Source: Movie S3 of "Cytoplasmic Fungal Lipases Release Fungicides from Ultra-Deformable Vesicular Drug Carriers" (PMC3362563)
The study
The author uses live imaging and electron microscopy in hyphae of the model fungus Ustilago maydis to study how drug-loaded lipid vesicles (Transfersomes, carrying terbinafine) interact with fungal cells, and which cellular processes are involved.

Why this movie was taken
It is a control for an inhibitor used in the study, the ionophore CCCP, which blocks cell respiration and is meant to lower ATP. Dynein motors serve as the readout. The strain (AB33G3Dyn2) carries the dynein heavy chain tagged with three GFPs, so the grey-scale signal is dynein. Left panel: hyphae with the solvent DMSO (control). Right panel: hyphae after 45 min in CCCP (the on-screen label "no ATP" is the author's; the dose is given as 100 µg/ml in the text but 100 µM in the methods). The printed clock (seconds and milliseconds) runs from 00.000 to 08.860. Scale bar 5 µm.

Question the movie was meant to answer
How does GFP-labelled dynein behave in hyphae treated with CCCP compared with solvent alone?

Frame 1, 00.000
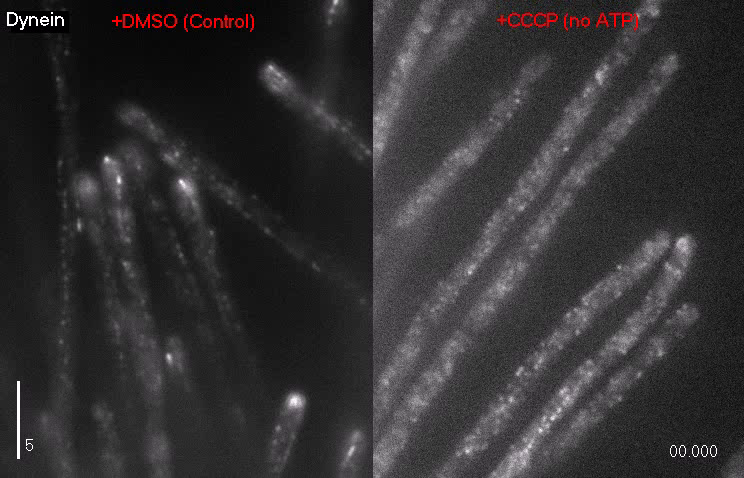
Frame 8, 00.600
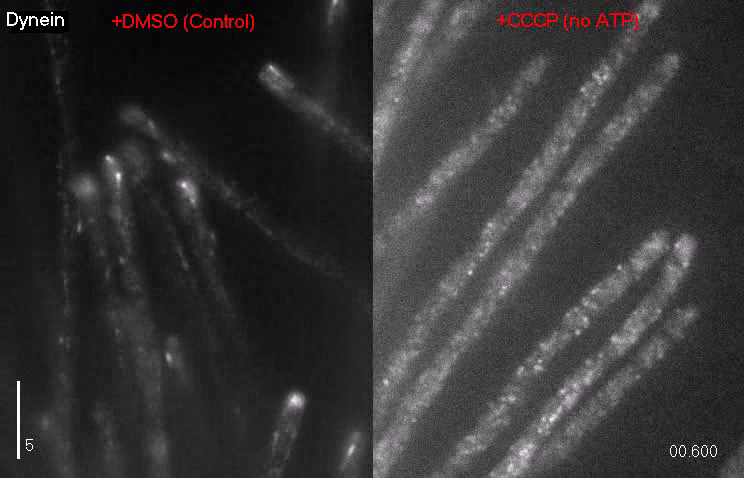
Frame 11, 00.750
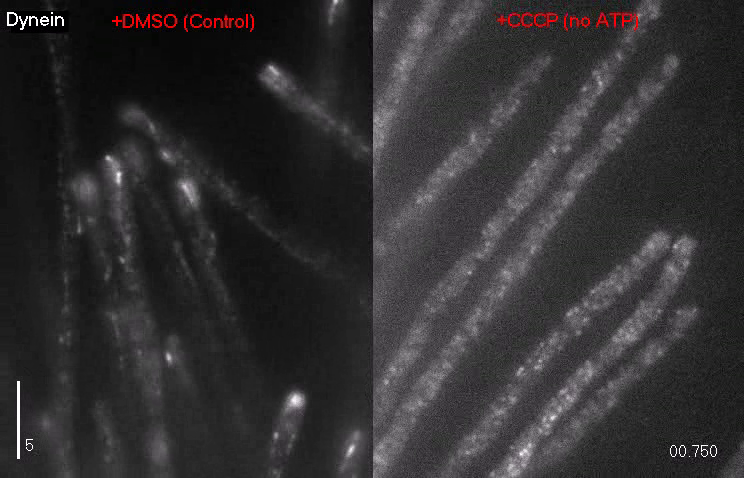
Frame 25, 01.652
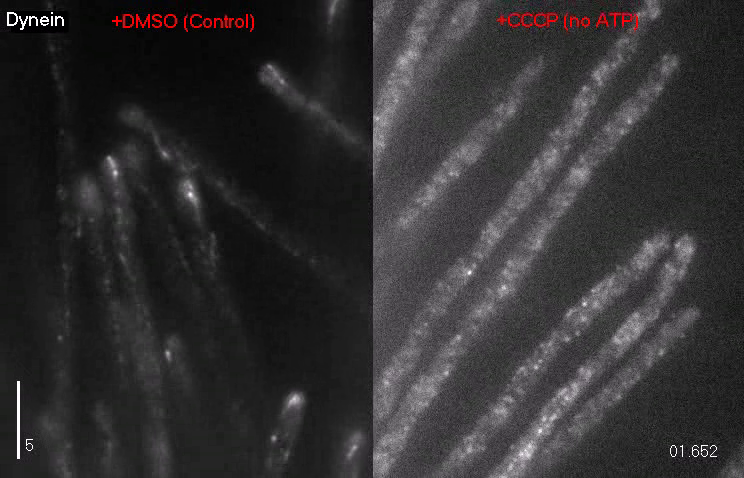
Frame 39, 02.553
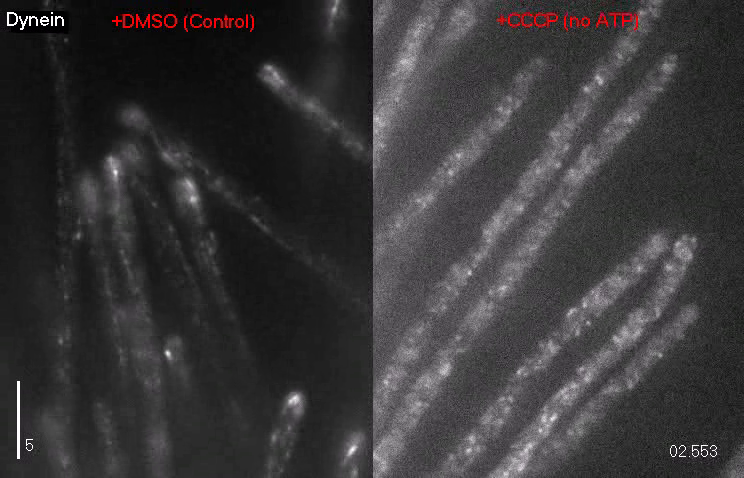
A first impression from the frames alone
Lost tip pools mean CCCP did not simply freeze dynein in its normal pattern. Seen: treated hyphae already carry dynein spread along the shafts with few strong tip pools at the first frame, and the bright puncta then show no sustained transport. Solvent hyphae keep apical pools throughout. Established: both dynein and kinesin need ATP, and dynein without nucleotide binds microtubules tightly. Inference: sudden ATP loss should have trapped the tip pools as well as the shaft puncta. Their absence implies a redistribution phase before the arrest. Kinesin delivery may have failed before dynein departure, plus ends may have shortened, or dynein may have dropped off and rebound along the shaft. The 45 min before imaging hides this. If it is real, the two motors or the plus-end anchor differ in sensitivity to falling ATP or to acidification.

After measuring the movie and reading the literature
Dynein lacks strong tip pools in CCCP-treated hyphae
In five fungal threads from one field treated for 45 minutes with a respiration blocker, the motor dynein is nearly stationary and spread along the thread instead of concentrated at the tip, which would fit a slow run-down of delivery before movement stopped, but the cells were never filmed before treatment.

Dynein in Ustilago hyphae normally gathers at microtubule plus ends near the tip, delivered by kinesin-1, and leaves carrying endosomes. The movie was made to show that CCCP stops dynein. The first reader noticed that treated hyphae also lack tip pools.

What cannot be tested comes first. The treated hyphae were not filmed before CCCP; there is no tubulin, EB1 or kinesin marker and no ATP or pH measurement; there is one field per condition, and the other movies carry no dynein. So cause and mechanism are inference.

What is seen holds. Tip-to-shaft brightness is 1.8-3.6 in 5 of 6 DMSO hyphae and 0.77-1.34 in 5 of 5 CCCP hyphae. The difference survives display gamma, persists in every part of the clip, and pools planted on the CCCP tips were recovered at 2.2-2.6. A moving-line search finds 23-83 run-like lines per 10,000 in DMSO and 2-11 in CCCP, while planted runs are detected in all five CCCP hyphae. This agrees with Fig. S4.

Several results are less tidy. One DMSO hypha has no pool, so ranges overlap. Two CCCP hyphae have a slight tip excess. A haze-insensitive measure gives only p=0.08, and another background choice p=0.18 because it fails for one hypha. DMSO pools D1 and D4 fade during the clip. Two CCCP hyphae keep a small excess of run-like lines over shuffled images.

The interpretation is half right. An instant freeze should keep pools, so if these hyphae had pools, some redistribution came first. But sudden ATP loss was the reader's assumption; the paper says motility stopped within 30-45 min. Comet dynein exchanges with half-times of about 10 and 98 s and depends on delivery and EB1 retention. A slow decline gives ample time to empty it. Aspergillus without kinesin-1 shows the same pattern. Different sensitivity of the two motors is thus possible but not needed. A field difference, loss of growing microtubule ends, and non-ATP effects of CCCP (dose stated inconsistently) remain open.

The passages and figures checked report the arrest only, not dynein's position. I found no publication on dynein pools under CCCP, but four key primary papers could not be opened.

Verdict: a real difference between two fields, not described in the source text, best read as a new case of the known dependence of tip dynein on continuous delivery and anchoring. Filming the same hyphae through CCCP addition with tubulin and EB1 markers would decide it.

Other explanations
1. Field or cell difference: these CCCP hyphae may have lacked pools beforehand, or the ends may be non-growing or rear ends. For: one field per condition; DMSO hypha D2 also has no pool. Against: 0 of 5 CCCP ends has one. Untested: same cells before treatment. About 25%.

2. Loss of growing, EB1-bearing microtubule ends or microtubule shortening under low ATP/GTP or acid pH removes the anchor. For: retention is EB1-based. Against: puncta reach the tip, though whether they sit on microtubules is unknown. Untested: tubulin/EB1. About 15%.

3. Non-ATP effect of CCCP (acidification, depolarisation, toxicity) on dynein attachment. For: no ATP or pH measured; dose stated as 100 ug/ml and 100 uM. Against: nothing direct. About 8%.

4. Optics or display (focus, haze, bleaching, scaling). For: haze, rising background; bandpass measure only p=0.08. Against: difference stable to gamma; planted pools detected; in-focus puncta near CCCP tips. About 7%.

5. Instant freezing of the normal pattern. It predicts retained pools, which are not seen; survives only if rival 1 is true.

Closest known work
NEAREST: PMC9802684 (opened) states that loss of kinesin-1 (kinA) in Aspergillus makes dynein localise along microtubules and reduces its tip accumulation, citing Egan 2012, Penalva 2017 and Zhang 2010. Same end pattern; the cause is genetic and no energy inhibitor is involved.

PMC5476193 (opened): U. maydis comet kept up by kinesin-1 delivery and EB1 retention, half-times about 10 and 98 s. No energy depletion.

PMC4895713 (opened): 100 uM CCCP for 30 min in U. maydis cuts peroxisome random motion by >98%. Same drug and organism; the passages read do not report dynein position.

PMC4148197 and PMC7649786 (opened): reviews stating that plus-end dynein needs kinesin-1 (and dynactin); no CCCP result in the passages read.

LEFT AS NEW: only that weak tip pools accompany the CCCP arrest of dynein in U. maydis, in one field. PMC3041956, PMC2951472, PMC3912533 and PMC153116 could not be opened, so an earlier report cannot be excluded. Searches gave no direct match.

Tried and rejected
- Background just beyond the tip: rejected, because it failed for D5 where another hypha crosses (p=0.18); panel-wide background used instead.
- First path set and background: replaced, as some CCCP axes drifted off-centre; its values are reported.
- D6 and D8 (too little shaft) and the CCCP hypha cut by the upper frame edge: excluded from the comparison.
- Lag-1 correlation as a motility test: does not separate the panels; replaced by the moving-line search with shuffled and planted controls.
- Movie S3 as showing the loss itself: rejected, pools are already missing at the first image.

